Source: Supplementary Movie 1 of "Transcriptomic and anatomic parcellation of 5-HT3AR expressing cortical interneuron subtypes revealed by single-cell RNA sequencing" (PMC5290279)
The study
The authors study mouse cortical interneurons that express the serotonin receptor 3A, using Htr3a-GFP mice. They compare gene expression, position and embryonic origin of these cells during development.

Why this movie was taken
It belongs to the grafting experiments on embryonic origin. Tissue from the pallial-subpallial boundary (PSB) of an Htr3a-GFP embryo was grafted into the PSB region of an unlabelled wild-type brain slice of the same age (E14 in the text, E14.5 on the frames). A companion movie shows grafts from the caudal ganglionic eminence. Imaging was at two days in vitro (DIV 2). Single panel, greyscale: white is GFP in graft-derived cells; host cells are unlabelled. "IZ" marks the intermediate zone; the dashed curve is not explained. Confocal stacks 50 µm thick (3 µm steps) were taken every 10 min at 37 °C; the printed clock runs from 0 to 8 h. Scale bar 50 µm.

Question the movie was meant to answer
How do PSB-derived Htr3a-GFP+ cells behave in the host slice over several hours: do they move, and if so, how fast and how directly?

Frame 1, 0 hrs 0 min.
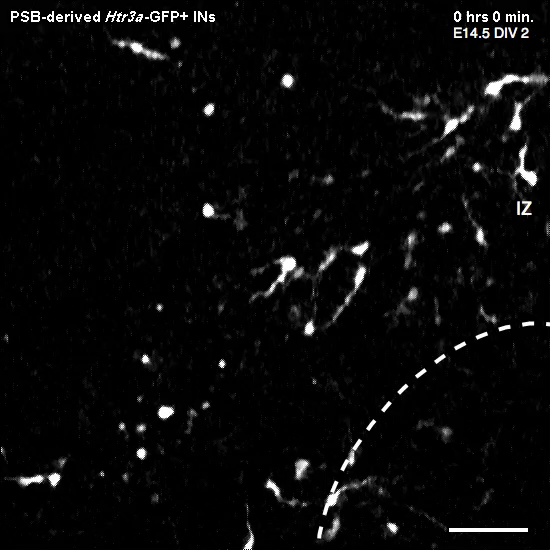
Cortical interneurons are born in the ventral forebrain and reach the cortex by tangential migration, and those expressing Htr3a are known from other work to come largely from caudal ganglionic eminence and nearby territories. An interneuron typically extends a leading process whose branches sample guidance cues. The centrosome and Golgi advance into a swelling ahead of the soma, then actomyosin contraction and microtubule forces pull the nucleus forward, giving a stop-and-go gait. Here GFP marks only graft-derived cells, so any such cell in host tissue has left the PSB graft, and the experiment asks whether it keeps moving, how fast and how directly.

After two days in vitro, labelled cells lie scattered singly or in loose groups, including around the IZ, so they have probably already dispersed, although the graft edge is not identified. Many look polarised for migration: compact somata carry one tapering process tens of micrometres long, and a cell in the central group forks its process in two. Processes point in several directions, which argues against one shared heading so far. Several round, process-free bodies could be dying cells, fragments, or cells whose processes are too faint or leave the imaged depth. One frame cannot show which cells are moving.

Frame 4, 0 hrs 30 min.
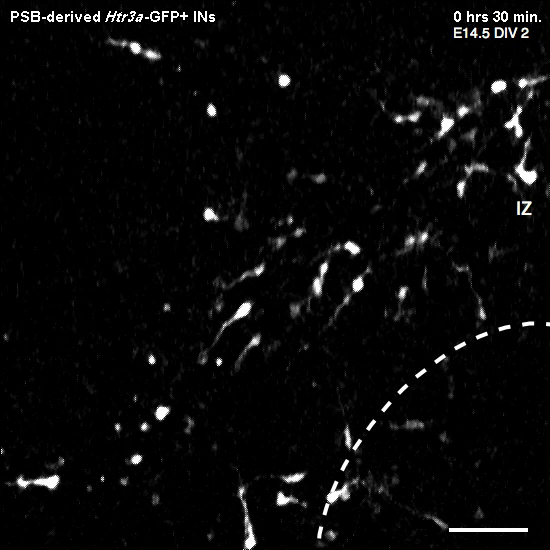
The PSB-derived cells are actively migrating, and unevenly: over these 30 minutes some cells move far while neighbours barely shift. The bright central cell probably covers about 40 µm, a net 80 µm/h. It is nearly still for the first 10 minutes, then leaps more than 20 µm down its process to where a swelling had just brightened. This fits nucleokinesis, with the nucleus pulled forward into the swelling, although neither nucleus nor cytoskeleton is labelled.

Headings differ. A cell left of the IZ label follows its curved process the opposite way, mostly in the last 10 minutes. At the lower edge, another cell fills out a process with a distal swelling while its soma stays put, perhaps preparing a step.

The isolated round bodies hardly move, consistent with stalled or dying cells or debris. The earlier "forked" central cell may have been overlapping cells, since several separate there, making individual identities tentative.

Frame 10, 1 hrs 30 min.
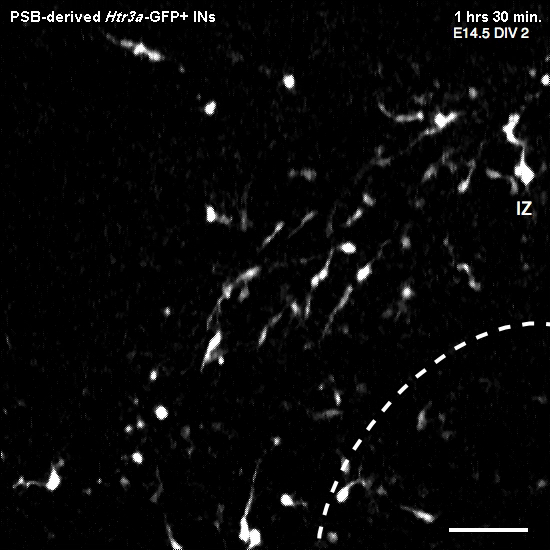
The PSB-derived cells keep advancing by bursts and pauses, and a shared route is becoming clearer. The bright central cell jumps roughly 25 µm in the first 20 minutes, then its soma holds still for the remaining 40 while the process ahead lengthens and shortens, consistent with probing between nuclear steps.

Behind it, a cell near the IZ label travels about 50 µm in the hour, fastest mid-interval. Others line up on similar paths, roughly parallel to the dashed curve; one seems to close on a cell ahead. Shared fibres or substrate cues might align them, but none is labelled. Traffic is not one-way: a compact cell above the IZ label moves the opposite way, mostly within 10 minutes, so a rounded shape alone does not mean stalled or dying.

At the lower edge, a compact cell crosses the tip of the elongating cell's process and carries on, covering about 38 µm in the first 30 minutes before it dims, so meeting another cell's process need not stop it. The crossed process and its swelling then shorten without a step by that soma, so this swelling did not lead to nucleokinesis. The longer process that stands there by 1:20 probably belongs to a second soma now pressed against the first.

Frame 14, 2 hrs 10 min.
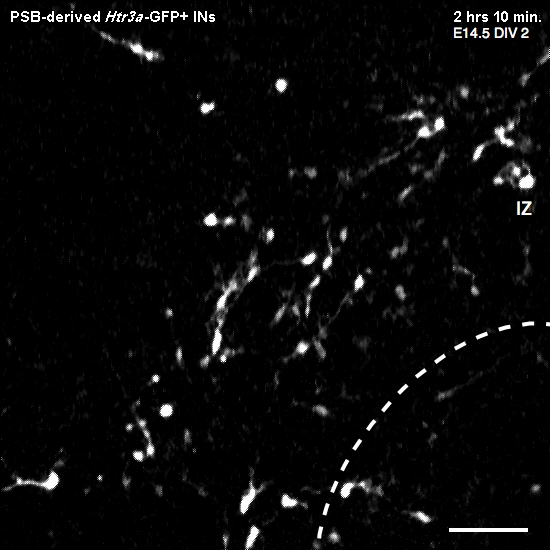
The PSB-derived cells keep migrating in steps, and one again shows its swelling before its soma moves. A bright oval cell in the central group sits still for 20 minutes, with a faint process reaching toward the cells lined up ahead. A swelling then brightens on that process, and 10 minutes later the soma occupies the same spot, about 25 µm from its start. This supports nucleokinesis, although overlapping neighbours make its identity tentative.

Traffic runs both ways. A dimmer cell covers roughly 45 µm along the shared route, more than half of it in one 10-minute leap. From the lower edge, another cell follows its process the opposite way for about 60 µm in 30 minutes, near 120 µm/h and the fastest run so far, then nearly stops beside a round body. The shared route is thus an axis rather than one heading.

Also at the lower edge, two touching somata separate, supporting the two-cell reading. The front one advances about 18 µm while its long process gives way to a short, apparently forked one, perhaps resampling direction.

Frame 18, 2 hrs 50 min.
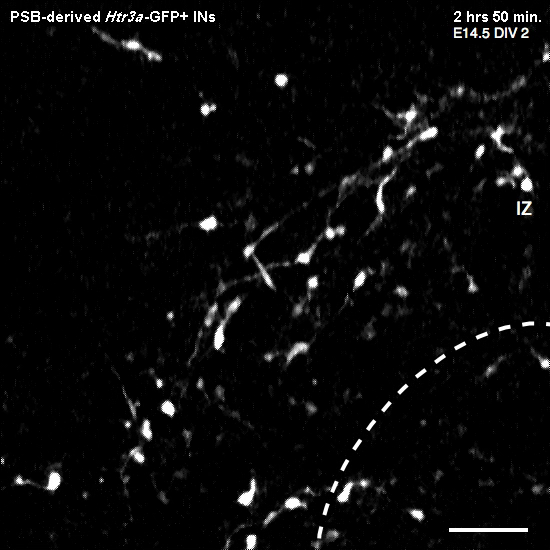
The PSB-derived cells do not all follow the shared axis: one slender cell in the central group cuts almost straight across it, away from the dashed curve. Over the last 30 minutes it follows its thin process about 40 µm, with more than 20 µm in one 10-minute step. It probably responds differently to local cues, but the image stack spans 50 µm of depth, so it may pass above or below the aligned cells without touching them.

Nearby, another cell climbs about 30 µm in 20 minutes toward the upper end of the route. Its long process shortens from the soma end while the far end stays roughly in place, consistent with an anchored leading process along which the soma is drawn. A neighbour first lengthens its process, then its soma jumps about 13 µm along it within 10 minutes.

The large bright cell lower in the group barely moves throughout, so pauses can outlast neighbours' steps.

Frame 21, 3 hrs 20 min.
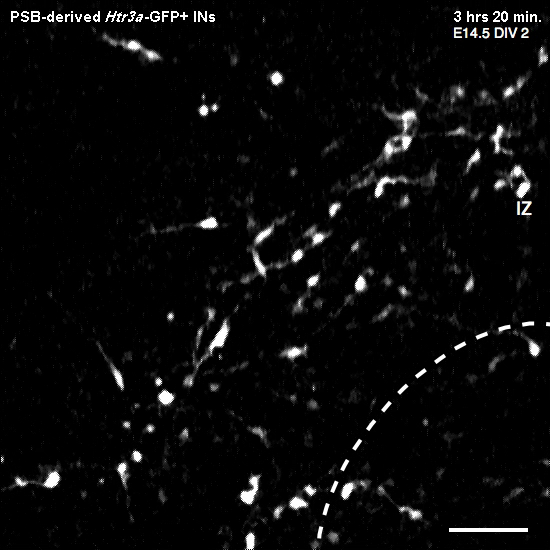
The PSB-derived cells are now changing direction as well as pausing. In the upper central group, one cell's soma moves only a few micrometres while its trailing process disappears and its leading process swings off the shared axis. The process then reaches about 35 µm toward the IZ label, so steering appears to come before nuclear movement.

Two touching cells separate in opposite directions, each by roughly 10-15 µm, so contact does not impose a common heading. The crossing cell has reached the shared route and slows to about 9 µm in these 30 minutes, lying end to end with another soma there, which itself moves about 14 µm up the route. A dark gap opens between them at 3:10, so the corner they form is two cells rather than one cell turning. Whether the meeting slowed the crosser is a guess.

In the lower-left cluster, a cell elongates and follows its process about 40 µm, near 80 µm/h, away from the dashed curve. A neighbour leaves in roughly the opposite direction, while a round body stays behind. The isolated cell above the central group keeps its soma fixed as its process becomes clearer, perhaps exploring before a step.

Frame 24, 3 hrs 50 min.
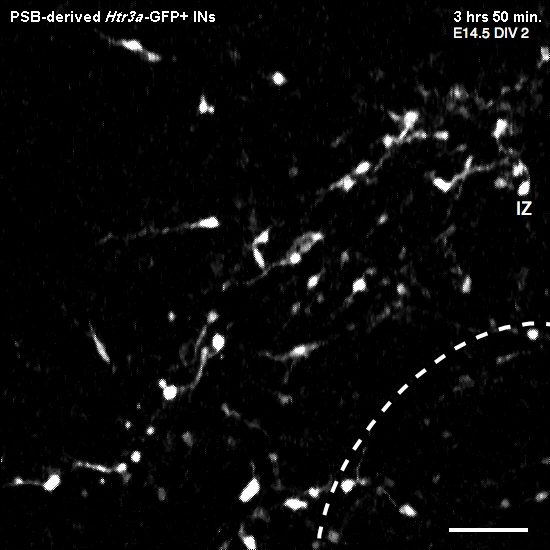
The PSB-derived cell that swung its process toward the IZ label now follows with its soma, supporting the idea that steering comes before nuclear movement. It advances about 40 µm in 30 minutes, near 80 µm/h, but accelerates: more than half comes in the last 10 minutes, when the soma passes where a swelling had stood on the process. Its process now reaches toward the cells beside the label, overlapping another cell's processes.

On the shared route, one cell jumps about 18 µm up in 10 minutes and stops; another descends about 25 µm and halts beside it. Contact might cause the pause, but depth could separate them.

Other cells change processes without moving their somata. In the lower-left cluster, one replaces its process with another at a steep angle, probably selecting a new leading process. The isolated cell above the central group lengthens its process from about 40 to 70 µm, consistent with continued exploration. The crossing cell shifts only about 6 µm beside the soma it met, so it is still pausing.

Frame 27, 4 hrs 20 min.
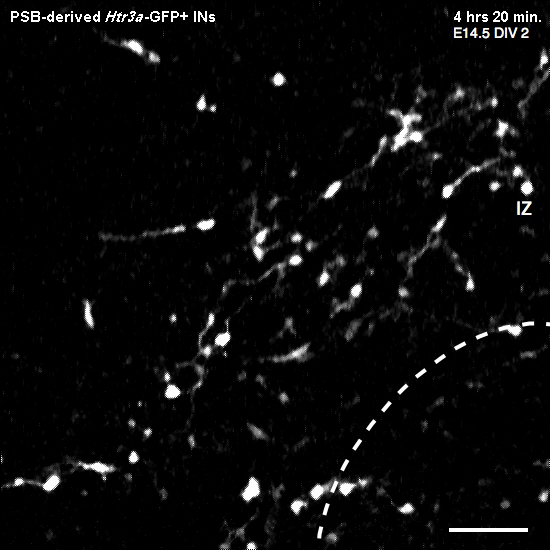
The PSB-derived cells keep stepping along pre-extended processes, and the overlap near the IZ label now resolves into two cells. One keeps its soma almost in place with its process toward the label. The other slides toward the dashed curve along a faint process already there, covering about 40 µm in 20 minutes, then nearly stops just short of an apparent fork. It may be choosing between branches, although at least one arm could belong to a neighbour.

On the shared route, the two cells that halted together separate to roughly 40 µm, so any contact pause was brief; whether they passed or recoiled is unclear.

The isolated cell develops a bright swelling about 18 µm ahead of its stationary soma, probably preparing a nuclear step. At the far left, a slender cell stretches, then shortens as its body shifts about 20 µm forward, mostly in the last 10 minutes, consistent with rear contraction.

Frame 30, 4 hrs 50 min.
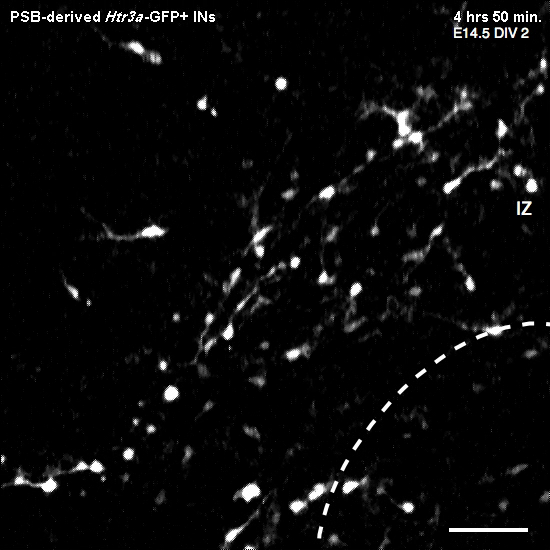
The isolated PSB-derived cell above the central group now takes the step its swelling foreshadowed, a clear case here of swelling first and soma after. The soma reaches the former swelling within about 10 minutes, stretches, then compacts farther along, covering about 34 µm in 30 minutes (near 70 µm/h). Its process shortens from the soma end while the outer part bends and appears to branch, so it probably keeps sampling direction as actomyosin and microtubule forces pull the nucleus forward.

On the shared route, what is probably one cell runs about 45 µm down past a neighbour whose soma hardly moves, so proximity need not halt traffic. The large bright cell also stays nearly still, but a swelling appears on its process about 20 µm ahead, perhaps preparing a step.

The far-left cell advances about 17 µm, mostly in the last 10 minutes, leaving a small spot behind, possibly a remnant of its trailing process. The cell at the apparent fork stays paused.

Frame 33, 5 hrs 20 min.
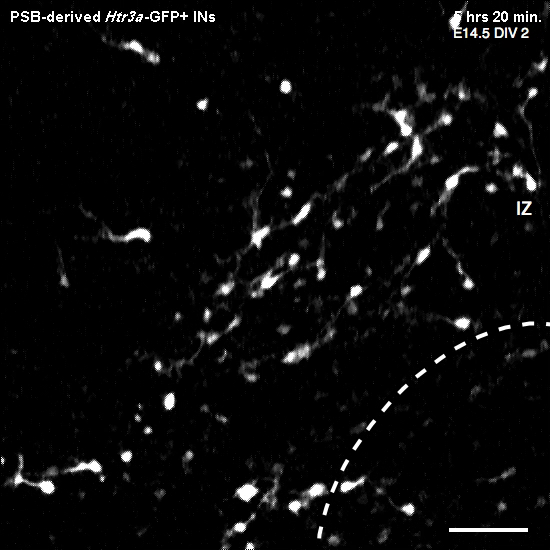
The PSB-derived cells are redirecting their processes and then stepping, and the apparent fork now resolves into two cells. The paused cell holds for about 20 minutes, then jumps roughly 17 µm down one arm in the last 10. The other arm stays behind with its own soma, so it was a neighbour's process, and no branch choice is needed to explain the pause.

The large bright cell, whose soma had barely moved for about four hours, probably takes the step its swelling foreshadowed. Within the first 10 minutes its soma leaves and an equally bright one fills the swelling's place, about 21 µm up the shared route; it then rests and leaps another 19 µm. A pause of hours can therefore end in ordinary saltatory migration.

The cell near the IZ label may be reversing polarity. Its soma barely shifts, but its process toward the label shortens by about half while a new one, about 20 µm long, grows from the opposite pole. The centrosome has probably moved toward that side, although it is unlabelled.

On the shared route, a cell extends its process before advancing about 20 µm, mostly in the last 10 minutes. In the upper cluster, another cell acquires a process of about 40 µm along the same axis with little soma movement.

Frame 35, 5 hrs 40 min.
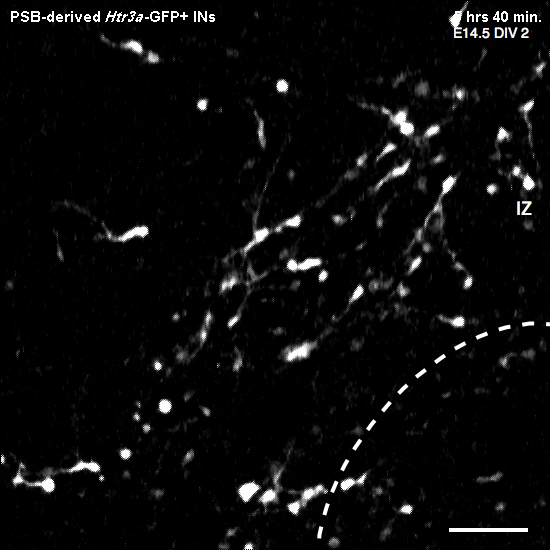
The PSB-derived cells continue to separate steering from translocation, and the cell near the IZ label now supports the polarity reversal suspected earlier. Its process toward the label is gone within 10 minutes, and the opposite one reaches about 35-40 µm while the soma barely moves, although a neighbour's process overlaps it. The cell has probably rebuilt its front before any nuclear step.

In the upper cluster, the cell that had pre-extended its process first brightens at a swelling along it, then its soma occupies that spot 10 minutes later, about 16 µm on, consistent with nucleokinesis.

Other steps are faster. At the lower edge, a cell leaps roughly 29 µm in the first 10 minutes, toward a process already there, then stalls beside a round body. In the central group, a compact body probably becomes the slender cell moving away from the shared route, about 41 µm in 20 minutes, although 10-minute sampling leaves its identity tentative. A different large bright cell, not the one that lately resumed moving, stays put there with a long side process, apparently still exploring.

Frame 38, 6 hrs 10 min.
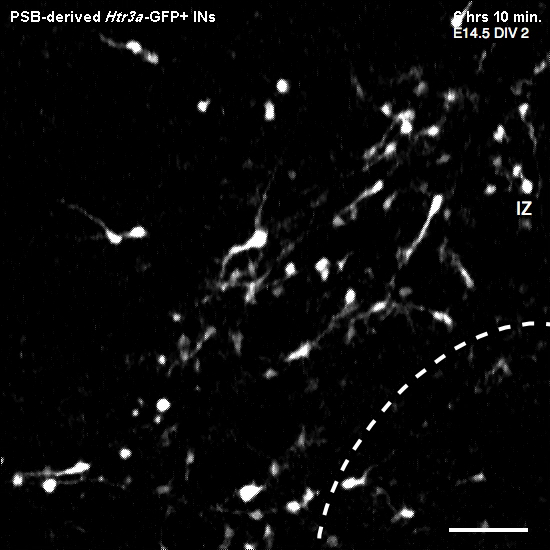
The PSB-derived cell suspected of reversing polarity near the IZ label now moves its soma along the new process, away from the label, so it has rebuilt its front and then followed it. The soma covers about 15 µm, mostly in the last 20 minutes, as the process thickens. The other arm beneath it separates, leaving a neighbour's process.

Next to it, a cell takes two steps of about 18 µm with a 10-minute rest between, about 35 µm in all. The first step ends where a dim body already stood, but a dim body remains after it leaves, so that was probably a neighbour rather than its swelling.

The isolated cell that last stepped at about 4:50 has moved its soma only some 9 µm since, but it now shows a round swelling about 16 µm ahead, probably preparing another nucleokinesis. Its long process runs onward from the swelling.

The large bright cell with the side process needs a caution: a nearby body slides about 24 µm into it, leaving one large soma. Two cells may now overlap, or one soma may have entered its own swelling.

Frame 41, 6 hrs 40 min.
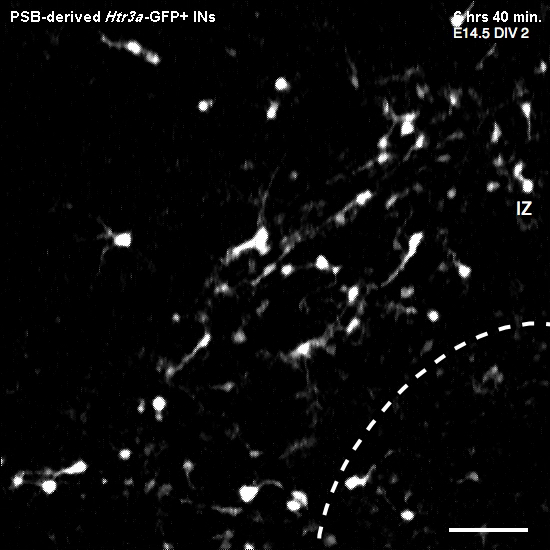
The PSB-derived cells keep converting swellings into nuclear steps, but the isolated cell left of the central group shows that a step can end in reorganisation. Its soma and swelling draw together and merge, mostly after the first 10 minutes, with a net soma shift of only about 10 µm. Its long process disappears and several short ones fan out, so it has probably entered a resampling phase.

Near the dashed curve, a cell on the shared route shows the usual sequence more clearly: a swelling brightens on its process, then within 10 minutes the soma occupies that spot, about 20 µm on, and nearly stops. Its neighbour rounds up and loses its process, perhaps pausing between polarised states.

The cell that reversed near the IZ label follows its new front another 28 µm or so, more than half in the last 10 minutes, as its process shortens. At the lower edge, a stationary cell grows a curved process of roughly 20 µm, again extending before any soma step.

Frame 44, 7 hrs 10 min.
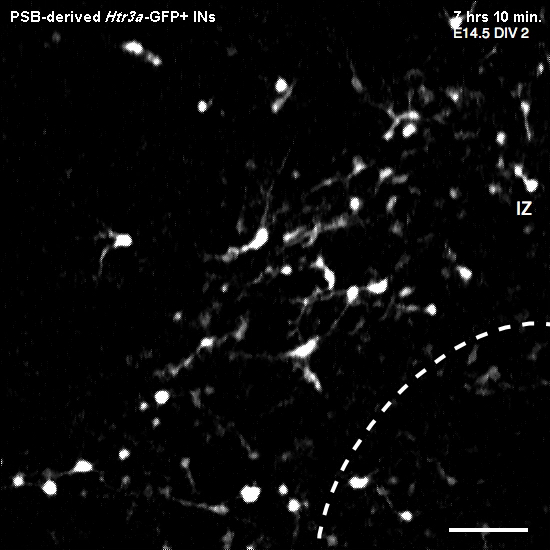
The PSB-derived cells steer their somata around bends laid out by their processes. In the central group, a cell first sends a process around a sharp corner; its soma then curves into the same bend while advancing only about 11 µm, and the process branches ahead. This suggests that the nucleus follows the established process, though neither nucleus nor cytoskeleton is labelled. The cell that reversed near the IZ label covers another 38 µm or so, over half in the last 10 minutes, turning with its process.

The isolated cell left of the group keeps its soma still while one of its short processes becomes dominant, supporting resampling followed by selection. On the shared route, an upper cell descends about 30 µm, then nearly stops; another rounds up and loses its visible process.

At the lower edge, the stationary cell's new curved process disappears, leaving a small body near its former tip; the process may have retracted or belonged to that neighbour.

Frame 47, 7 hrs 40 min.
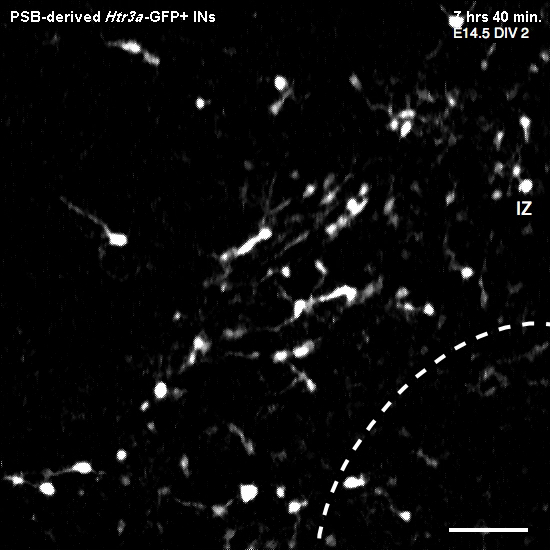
The PSB-derived cells are exchanging leading processes and moving their somata around bends, often in separate steps. In the isolated cell left of the central group, the process that led at 7:10 fades, and within the last 10 minutes one of about 45 µm appears elsewhere on the soma, which barely shifts. It lies along the line of the long process the cell lost after 6:10, where almost no signal remained in between. The cell has probably rebuilt its former front after sampling others, so it keeps its earlier process direction.

In the central group, the cell at the bend advances about 27 µm in two steps separated by a 10-minute near-pause, during which its branched process gives way to one clear path. A small body stays at the top of the bend, so part of the earlier curved soma may have been a neighbour. Behind it, the cell that reversed near the IZ label closes about 20 µm onto the next, and the two can no longer be distinguished.

Nearer the dashed curve, one bright elongated cell now shows two bodies about 13 µm apart; overlapping cells may be separating, or a swelling may be forming ahead of its soma.

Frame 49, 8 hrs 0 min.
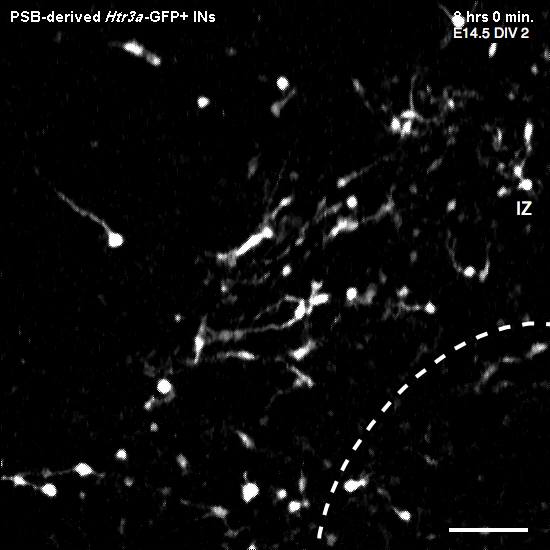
The PSB-derived cells end the movie still pausing and leaping. Of the two bodies in the bright cell nearer the dashed curve, one stays put for 10 minutes, then leaps about 20 µm along a faint process to where a spot already stood, consistent with nucleokinesis; its partner hardly moves, so these were probably two cells. The merged bright cells separate again as a slender one moves about 16 µm away from a round body. The small body at the top of the bend shifts about 11 µm, supporting a neighbour. The bend cell's soma pauses while a short process hooks back toward the shared axis, probably steering.

The isolated cell left of the group brightens its process along its whole length and extends it from about 45 to 50-55 µm, perhaps farther as a faint tip, while a fainter process is lost. This strengthens the case for front selection, though its soma has not yet followed.

Over 8 hours, many cells remain motile, with fast steps but pauses, reversals and mixed headings that reduce directness.

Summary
PSB-derived Htr3a-GFP+ cells migrate by extending a leading process, forming a swelling along it and drawing the soma forward. This fits nucleokinesis, although neither nucleus nor cytoskeleton is labelled. At 0 h, polarised cells are scattered, including around the IZ. By 0:30 a central cell leaps more than 20 µm in 10 minutes, and from 1:30 to 2:50 several cells line up on an axis roughly parallel to the dashed curve, moving both ways along it. Steering and translocation separate at 3:20–3:50, when a process swings before its soma follows. At 4:20–4:50 an isolated cell builds a swelling and steps into it, and at 5:00 a bright cell that had barely moved for about four hours probably does the same. Between 5:20 and 6:10, a cell near the IZ label replaces its front at the opposite pole, then moves that way. From 6:40 the isolated cell stops and fans out short processes; by 7:40–8:00 it has regrown a process of 50–55 µm along the line of the one it had lost. Many other cells still pause and leap, while a few bodies scarcely move throughout.

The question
The movie answers this partly. Movement is clear: many cells take steps of roughly 15–30 µm within 10 minutes. Active cells average about 70–90 µm/h over half an hour (0:00–0:30, 4:20–4:50), and the fastest run reaches about 120 µm/h (1:30–2:00). For comparison, MGE interneurons step about 15 µm after pauses near 30 minutes [PMC7642122], and interneurons in cortical slices average about 36–54 µm/h in the IZ [PMC1950908]. Sustained progress here can be far slower: the isolated cell, the easiest to follow, ends about 60 µm from its start, near 8 µm/h net over 8 hours.

Directness varies. The central cell ends about 68 µm away after a 73 µm path (0:00–1:30), and the isolated cell also keeps a fairly steady course. The cell that reverses near the IZ label is probably the one that advanced toward it at 3:20–3:50: it rests until 5:40, comes back, and by 7:10 is about 60 µm from its start after a path near 135 µm. Others travel opposite ways on one axis. Ten-minute sampling, overlap in depth and tentative identities prevent a population speed or directness index. The movie contains no CGE comparison.

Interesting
First, one cell rebuilds its front before the soma moves, in the reversal (5:20–6:10). The isolated cell also tests several short processes, then regrows its old front (6:40–8:00), though its soma has not followed by the end. In other interneurons, the centrosome selects a new process arising at the soma and the former one retracts, which can reverse polarity [PMC10695954]; the same may happen here. I am fairly confident of the order in the reversal, less of the mechanism. Labelling centrosome and nucleus, imaged every 1–2 minutes, would test it.

Second, cells share an axis but not a heading (1:30–5:20). In other slices, about 18% of IZ interneurons move back toward the subpallium, and corticofugal axons are a proposed substrate [PMC1950908]. Fibres or neighbouring cells might therefore guide these cells without setting direction. I am confident of two-way traffic, but the substrate is a guess. Labelling axons and radial glia, disrupting them and tracking in three dimensions would help.

Third, some labelled cells stay put for hours beside motile ones. An elongated body far from the dashed curve, perhaps two touching cells, moves only a few micrometres in 8 hours, although a thin process at its end comes and goes. It could be paused, settling or unhealthy. The bright cell that probably restarts at 5:00 shows that hours of stillness need not be final. The immobility is clear, its cause uncertain. A viability dye, longer imaging and staining for maturation markers afterwards could separate these.

